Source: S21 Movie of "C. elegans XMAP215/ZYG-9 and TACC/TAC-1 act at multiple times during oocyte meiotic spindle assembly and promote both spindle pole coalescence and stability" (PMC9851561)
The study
The authors use fast-acting temperature-sensitive alleles of zyg-9 (XMAP215 family) and tac-1 (TACC family), two regulators of microtubule stability, in C. elegans. They shift live oocytes between 15°C (permissive) and 26°C (restrictive) at chosen times to ask when these proteins are needed in meiotic division, which takes place without centrosomes.

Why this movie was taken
It belongs to the metaphase upshift experiments. One zyg-9(or1984ts) oocyte, filmed inside the whole worm, was moved from 15°C to 26°C after a bipolar spindle with aligned chromosomes had formed. GFP::ASPM-1 (apparently cyan) marks spindle poles; mCherry::H2B (apparently magenta) marks chromosomes. Spinning disk confocal stacks (1 µm steps, 20 µm deep) were taken every 10 s, shown as a single 3D Imaris view from the upshift to the end of meiosis I, played at 5 frames per second. The view is rotated at some point, so not every frame is a time step. An orange sphere is an added mark for the upshift; it is absent from the first frame shown and present in the last. Scale bar 1 µm. No clock is printed.

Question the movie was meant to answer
How do the spindle poles and chromosomes behave when ZYG-9 is inactivated at metaphase?

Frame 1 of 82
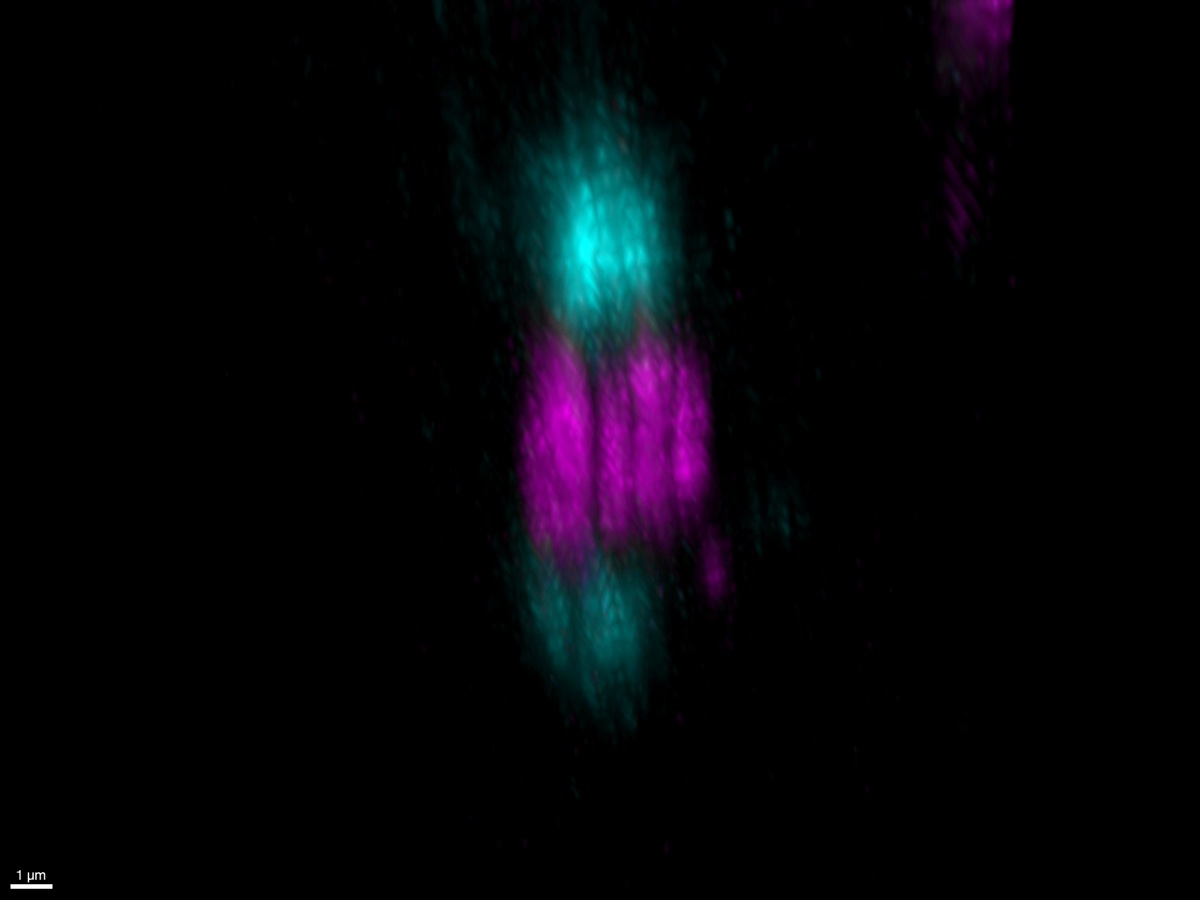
The C. elegans oocyte is holding a bipolar meiosis I spindle that it built without centrosomes. In such oocytes, microtubules gather around the chromosomes, and motors and crosslinkers sort their ends into small foci that merge into two poles. ASPM-1 marks those poles: here it forms two opposed masses, with the chromosomes, marked by H2B, packed side by side between them. At least three or four chromosome bodies can be told apart, probably some of the six bivalents (paired homologs joined by a crossover), with their long axes along the spindle as expected at metaphase. Their apparent length of about 5 µm probably includes optical stretch in depth, which could also make the poles look more diffuse. One pole carries much more ASPM-1 signal, either a real asymmetry or an effect of depth. A small H2B spot lies beside the weaker pole, its identity unclear; the separate H2B signal farther away probably belongs to another nucleus.

ZYG-9, with its partner TAC-1, regulates microtubule stability. The upshift mark is still absent, so this is probably the spindle made with working ZYG-9. Inactivating the protein now asks whether an established spindle still needs it to keep two poles and to segregate chromosomes.

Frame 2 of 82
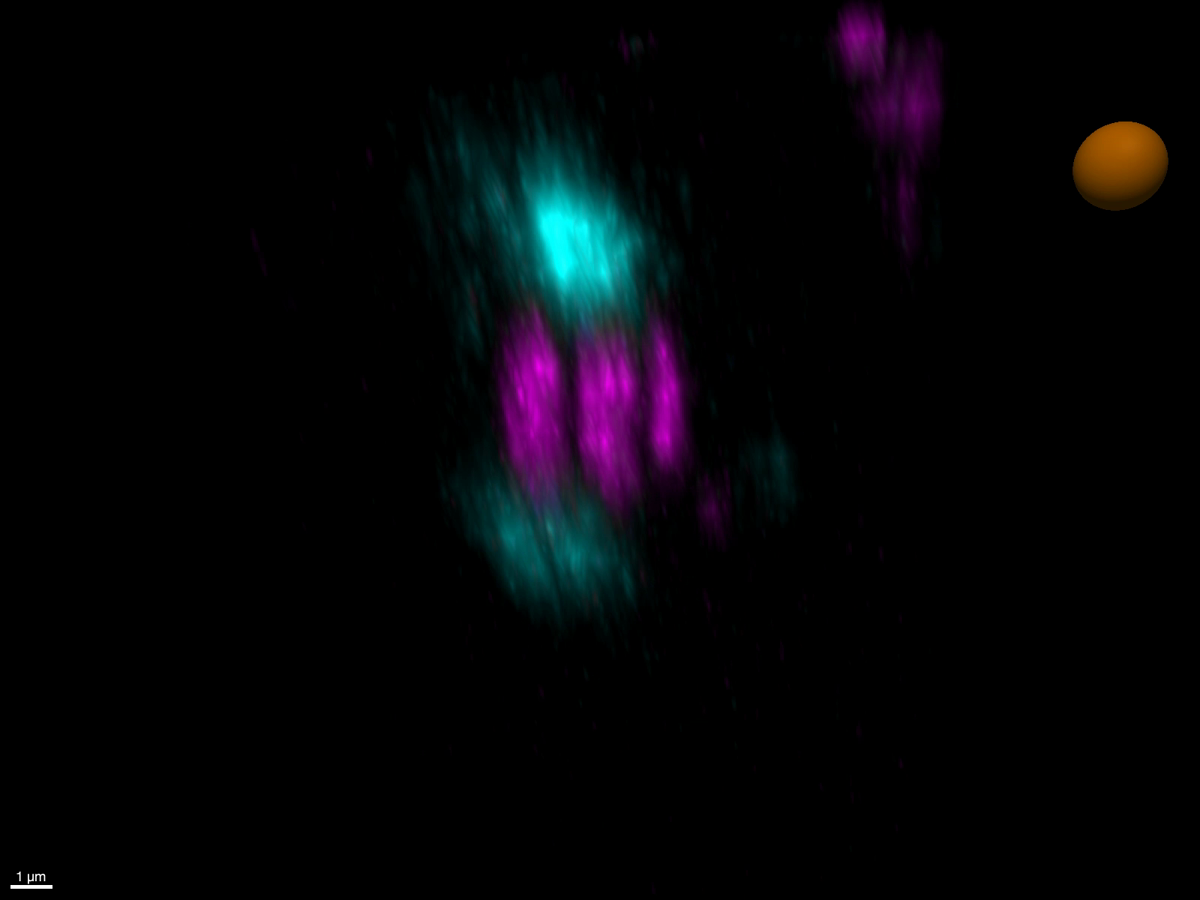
The oocyte still holds a bipolar metaphase spindle as the upshift mark appears, so this is essentially the starting state for ZYG-9 loss. ASPM-1 remains in two opposed masses, and H2B now resolves into three clear chromosome bodies, still side by side and aligned along the spindle. The wider gaps between them don't show that chromosomes have separated; overlapping bivalents probably just project differently.

The poles appear closer together and the chromosomes shorter, but the distant H2B signal has shifted too, so a turned view or worm movement could explain both without the spindle contracting. The weaker pole looks broader and the stronger one more compact, which is also too ambiguous to read as pole loosening or focusing. A faint ASPM-1 patch to the side of the spindle was already present, so it is not a new pole produced by the upshift. The mutant protein may be starting to fail, but no clear consequence is visible yet.

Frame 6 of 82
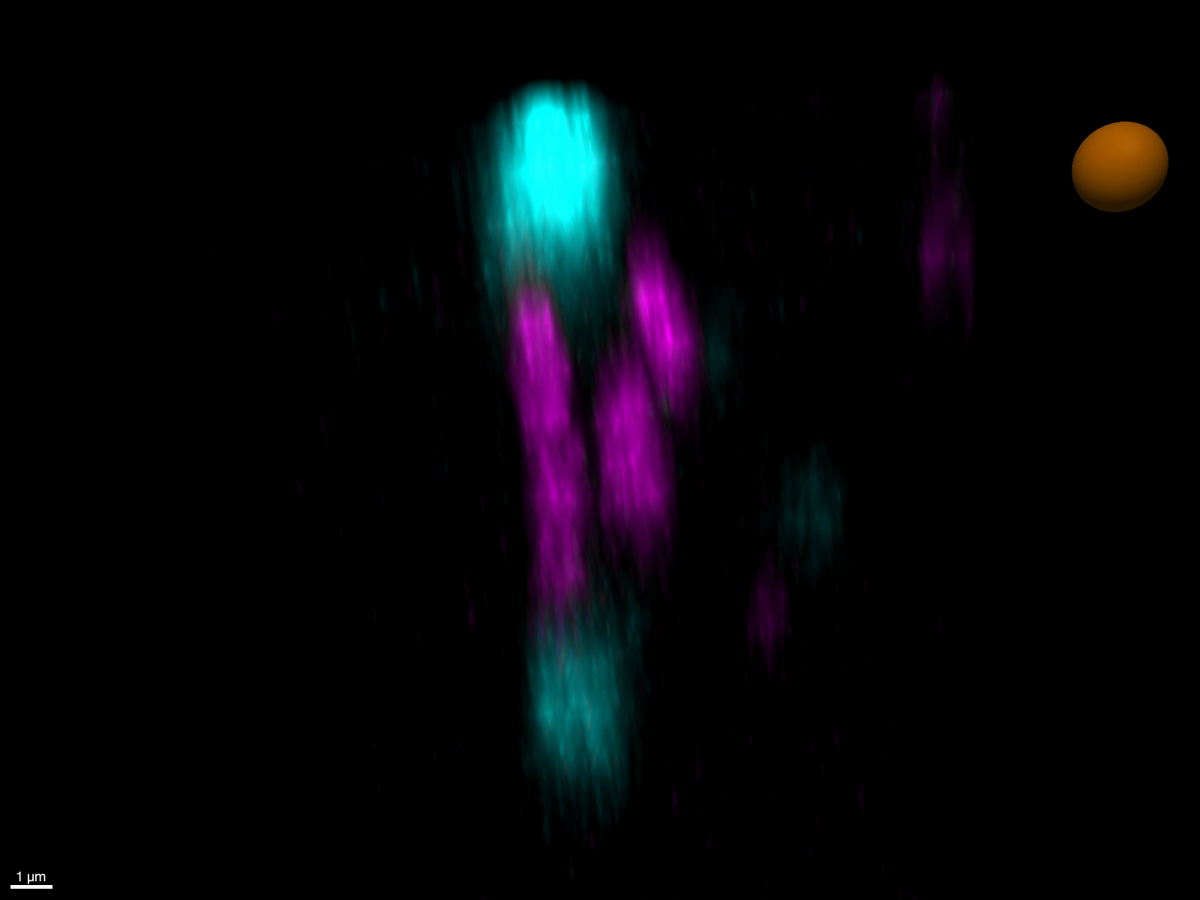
The oocyte keeps two opposed poles through these first frames after upshift, about 40 s if each is a time step, but its chromosomes begin to lose their shared alignment. One bivalent shifts toward the stronger pole: it goes from halfway along the pole-to-pole axis to little more than a quarter of the way from that pole, while the neighbouring H2B bodies stay centred near the middle. A bivalent drifting off the plate would do this if it lost balanced pushing and pulling as ZYG-9 fails.

The ASPM-1 masses also move apart in projection, from about 7 to 12 µm, and the chromosomes lengthen much less. Most of this is probably the spindle tilting or worm movement, with depth stretch exaggerating it. Tilt is a weaker explanation for the stagger, because a level plate seen from the side should look more even as the poles spread to full length, not less. Another H2B body becomes very long with a faint waist, probably two bivalents overlapping end to end; no homologs separate.

The brighter stronger pole could be ASPM-1 gathering or signal stacking along the line of sight. The lateral ASPM-1 patch stays faint, so no robust third pole has formed.

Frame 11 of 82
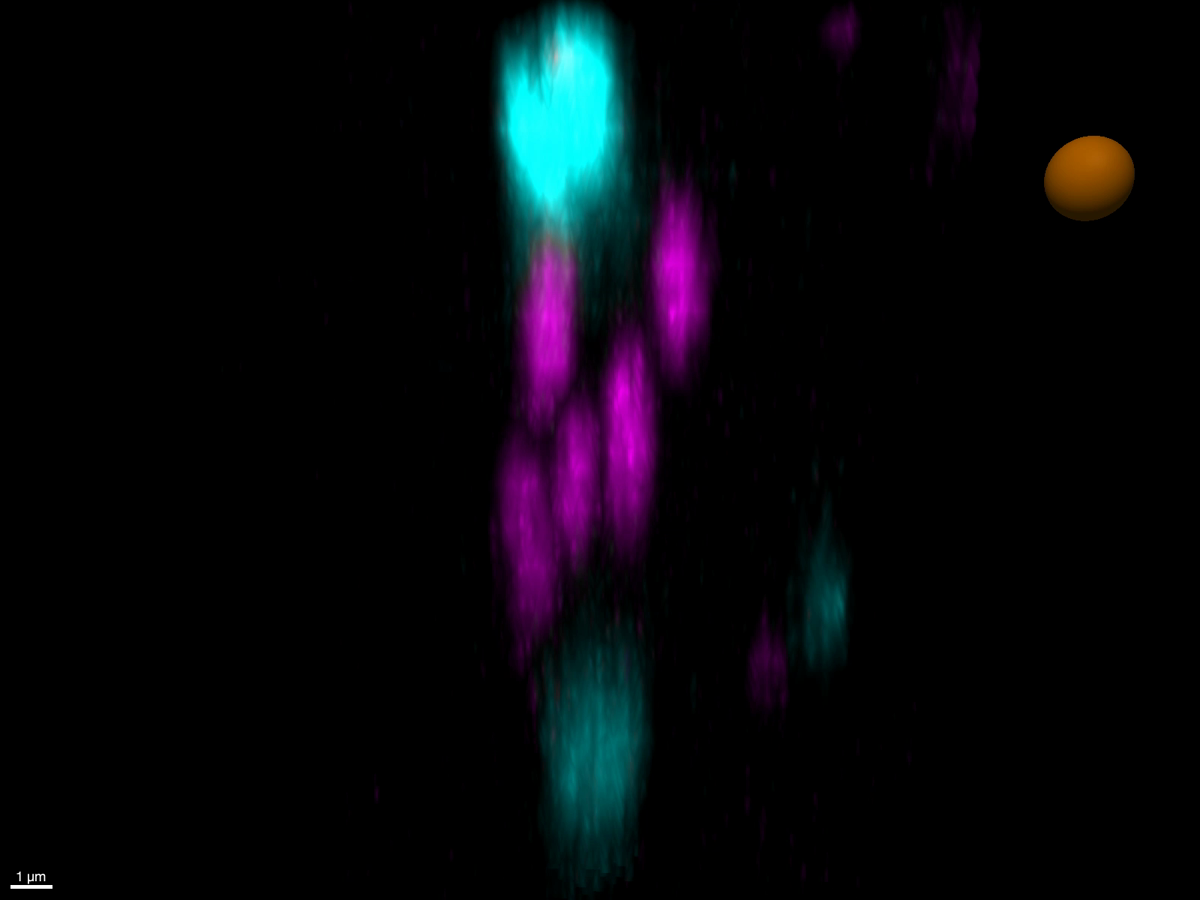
The oocyte still keeps its spindle bipolar, with no homologs visibly separating, but its chromosomes are now clearly staggered along the axis. The long H2B body resolves into two end-to-end chromosomes, with a third slipping into view beside them. Five bodies can be counted, probably five of the six bivalents.

Two of them sit only about a quarter to a third of the way from the stronger ASPM-1 mass, the others between the middle and two thirds. They were level at upshift, when the poles looked closest together. A perpendicular plate that was merely tilted in depth should become more even as the poles reach full separation, so some bivalents are probably truly off the equator. In control oocytes, aligned bivalents stay within about 0.5 µm of the equator [PMC10329006]. The poles reach about 14 µm apart in projection, in similar steps of under 1 µm; depth stretch and tilt make this a poor measure of true spindle length.

The lateral ASPM-1 patch brightens nearly threefold and enlarges over two steps, a possible extra focus worth following. The last three frames are nearly identical apart from a slight turn of the view, so they probably add no biological time.

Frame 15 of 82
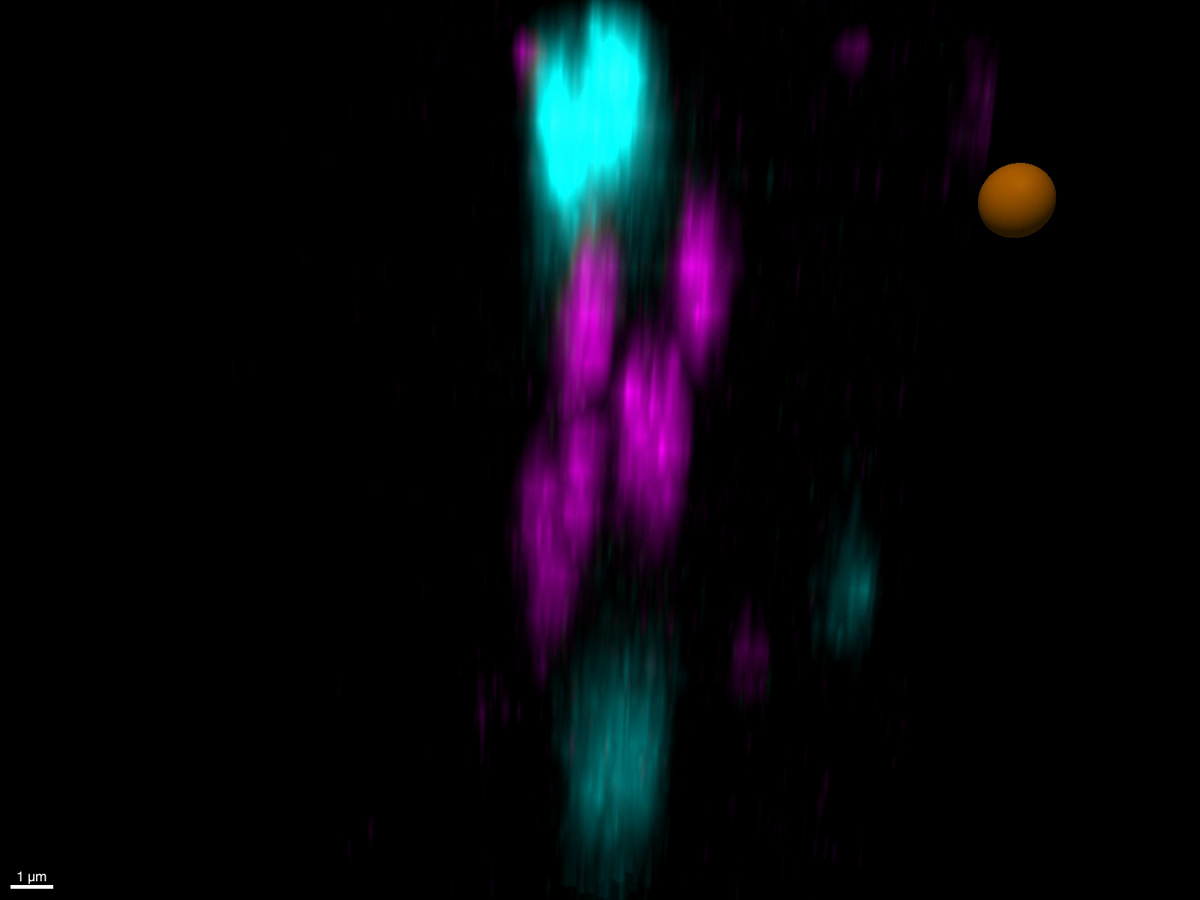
The oocyte shows no clear biological change here. Poles, chromosomes, outside nuclei and even the upshift mark glide past one another smoothly while keeping their shapes, as expected if one time point is being turned, so these frames probably add no time since ZYG-9 was targeted.

The turn does clarify the spindle's layout. The broadening central H2B body now shows two parallel bright ridges. It is probably two bivalents, one previously hidden behind the other, which would bring the count to the expected six; a single bivalent seen from its wider face is the alternative. It is not evidence of homologs separating.

The stronger ASPM-1 pole shows a deeper cleft at its outer end, so it may be made of two closely joined foci rather than one compact mass, but this is a feature brought into view, not pole splitting. A small H2B spot emerges from behind or in front of that pole, its identity unclear. The lateral ASPM-1 patch remains separate from both poles.

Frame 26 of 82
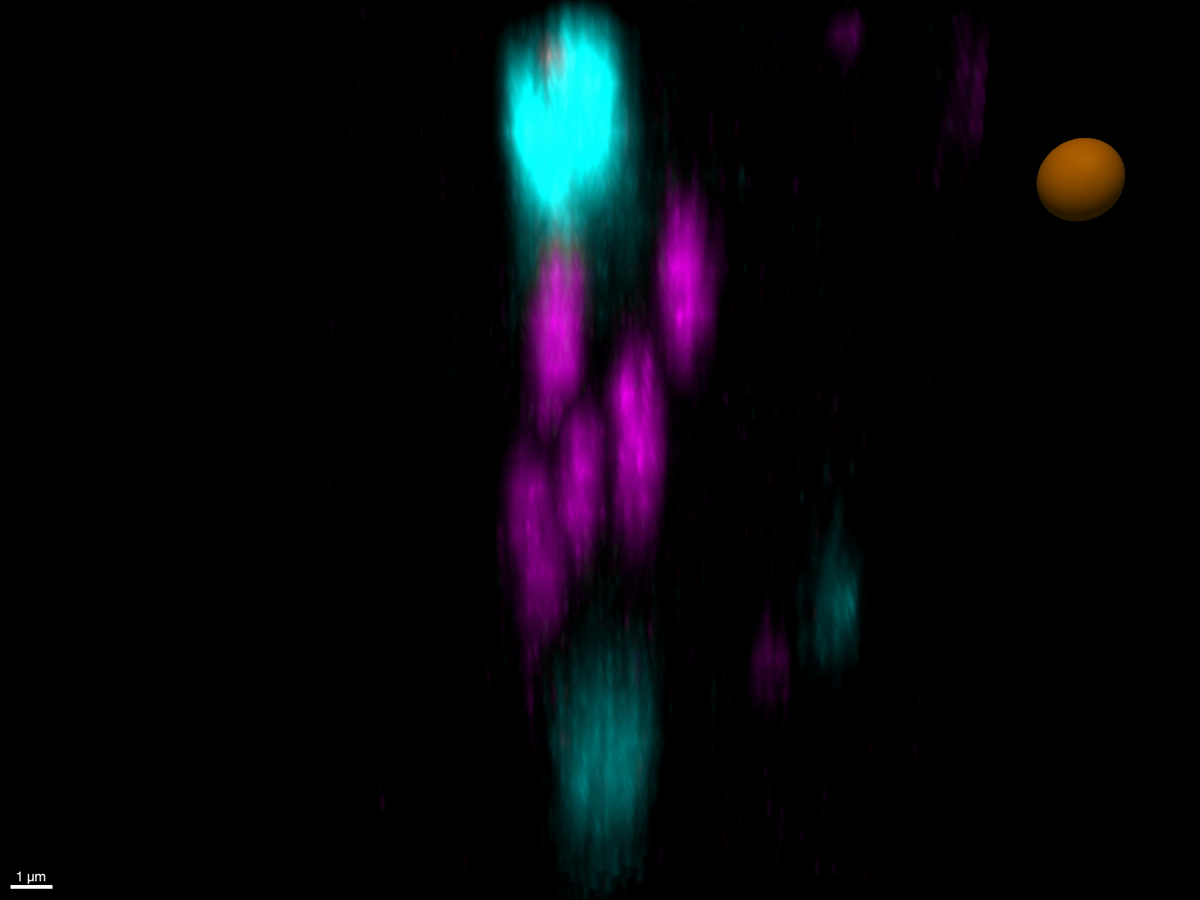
The oocyte again shows no sign of progress: the view turns a little further and then swings back, with poles, chromosomes and outside nuclei retracing their paths, so this is still the same moment, about 70 s after upshift. The turn, about 20° in all, nevertheless shows that the chromosomes are not all on one plate.

At its extreme, the broad central H2B body opened into two parallel bodies, then closed as the view returned. Two bivalents passing in front of one another explain this better than one seen face-on, giving the six expected in a *C. elegans* oocyte. Because the gap closes again, it isn't homolog separation.

Both poles slide together through the turn, so the spindle axis lies almost in the plane of view, and projection cannot create much stagger. Two bivalents still sit about a quarter of the way from the stronger pole. Even if depth is stretched about twofold, this leaves them more than 1 µm from the equator, well beyond the roughly 0.5 µm of control oocytes [PMC10329006]. Incomplete or lost congression is therefore likelier than a tilted plate, although worm movement during a stack could distort depth. The small H2B spot moves clear of the stronger pole and back over it, so it lies in front of or behind that pole.

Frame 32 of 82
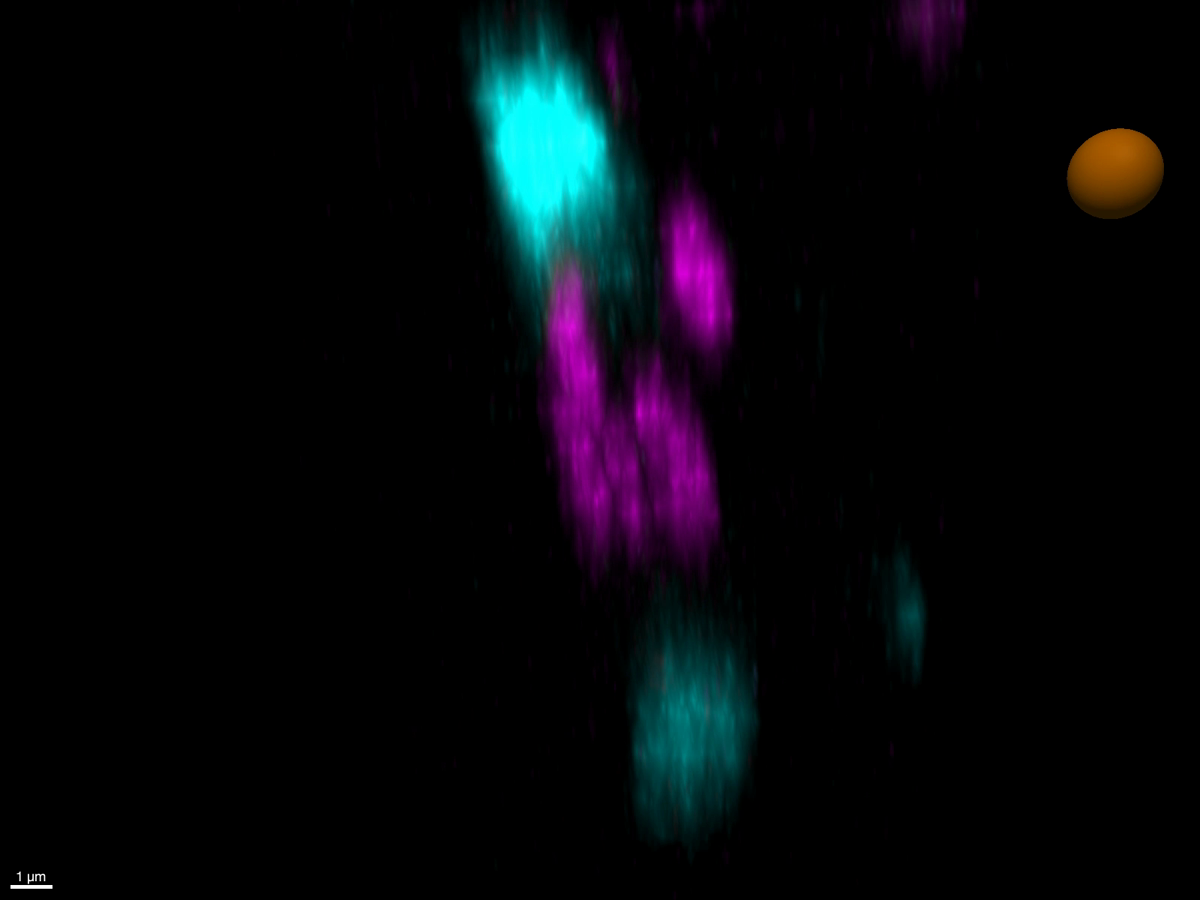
The oocyte is moving forward in time again. After a few frames that still show one turned moment, the last three change shape from one to the next and probably cover about 30 s. The spindle is still bipolar and in metaphase. Its axis and the bivalents tilt together, which suggests they remain mechanically linked, although worm movement could turn the whole assembly.

Most bivalents pack closer together, while one stays off the group, still only about a quarter of the way from the stronger pole. It keeps that place as the spindle changes tilt, which supports true misalignment: either it has lost balanced force on its two sides, or it has lost microtubule contacts that would bring it in. No homologs visibly separate.

The stronger ASPM-1 pole briefly shows two lobes, then a single bright core with a fringe reaching toward the chromosomes, and the weaker pole widens slightly. ZYG-9 loss could be loosening the poles, but the changes are small and brief. The lateral ASPM-1 patch falls to less than half its brightness, which weakens the idea of a growing extra pole.

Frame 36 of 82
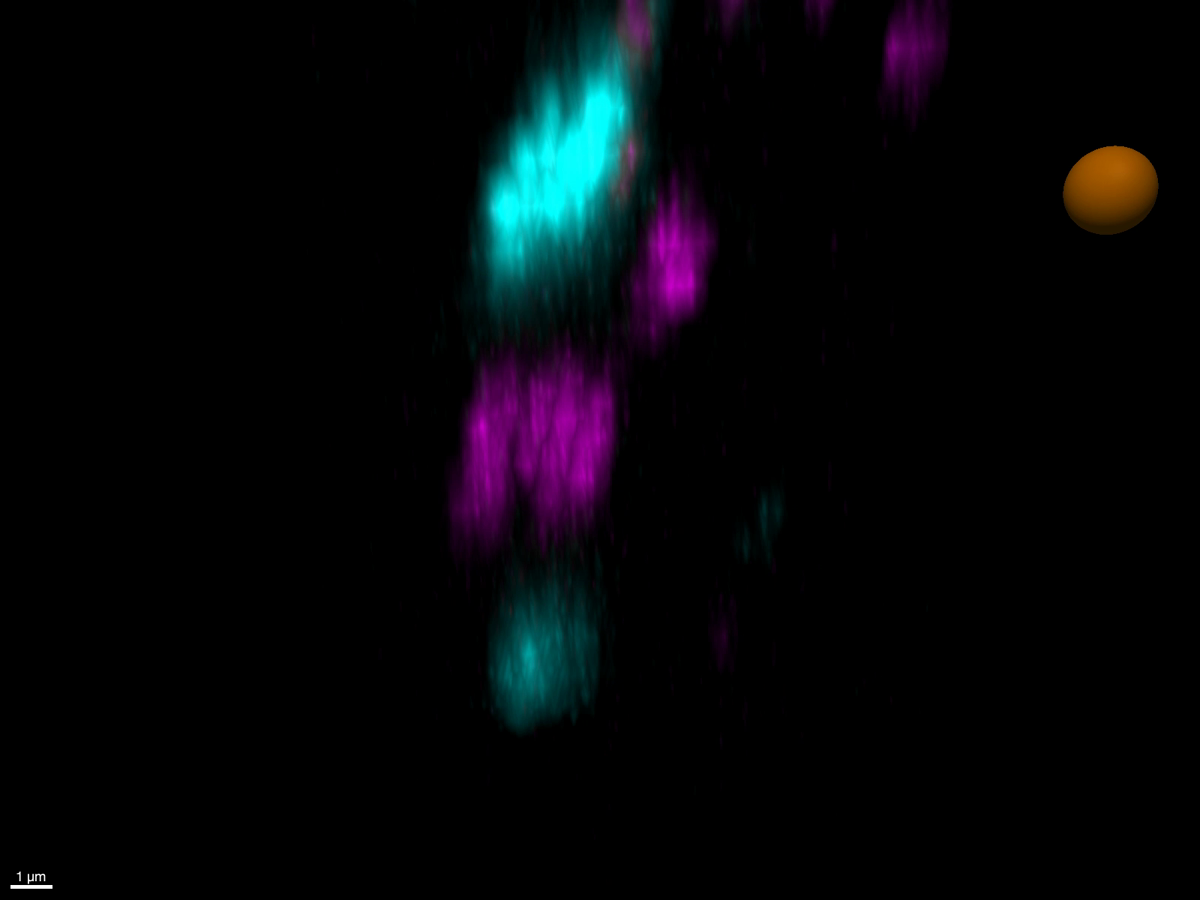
The oocyte brings one of its two off-centre bivalents back to the equator while the other stays behind. Over roughly the next 30 s, the one that had touched the stronger pole draws clear of it, and the main group now lies nearly level at about the middle of the spindle. The chromosomes can therefore still be moved along this spindle despite the upshift. The remaining outlier goes the other way, from about a quarter to less than a fifth of the way from the stronger pole, so its misalignment is not resolving.

The stronger pole may be losing focus. Its ASPM-1 goes from one rounded core to two lobes, then to a broad, slanted band with several bright ridges. If real, this would fit microtubule ends no longer being gathered tightly as ZYG-9 fails. A pole turning its broad side into view could look the same, especially since most of the change comes in one step, when the poles come closer in projection, from about 14 to 11 µm, and outside nuclei shift. Tilt explains that approach better than spindle shortening.

Both poles persist, no homologs separate, and the lateral ASPM-1 patch fades to fragments, so it is not maturing into a pole.

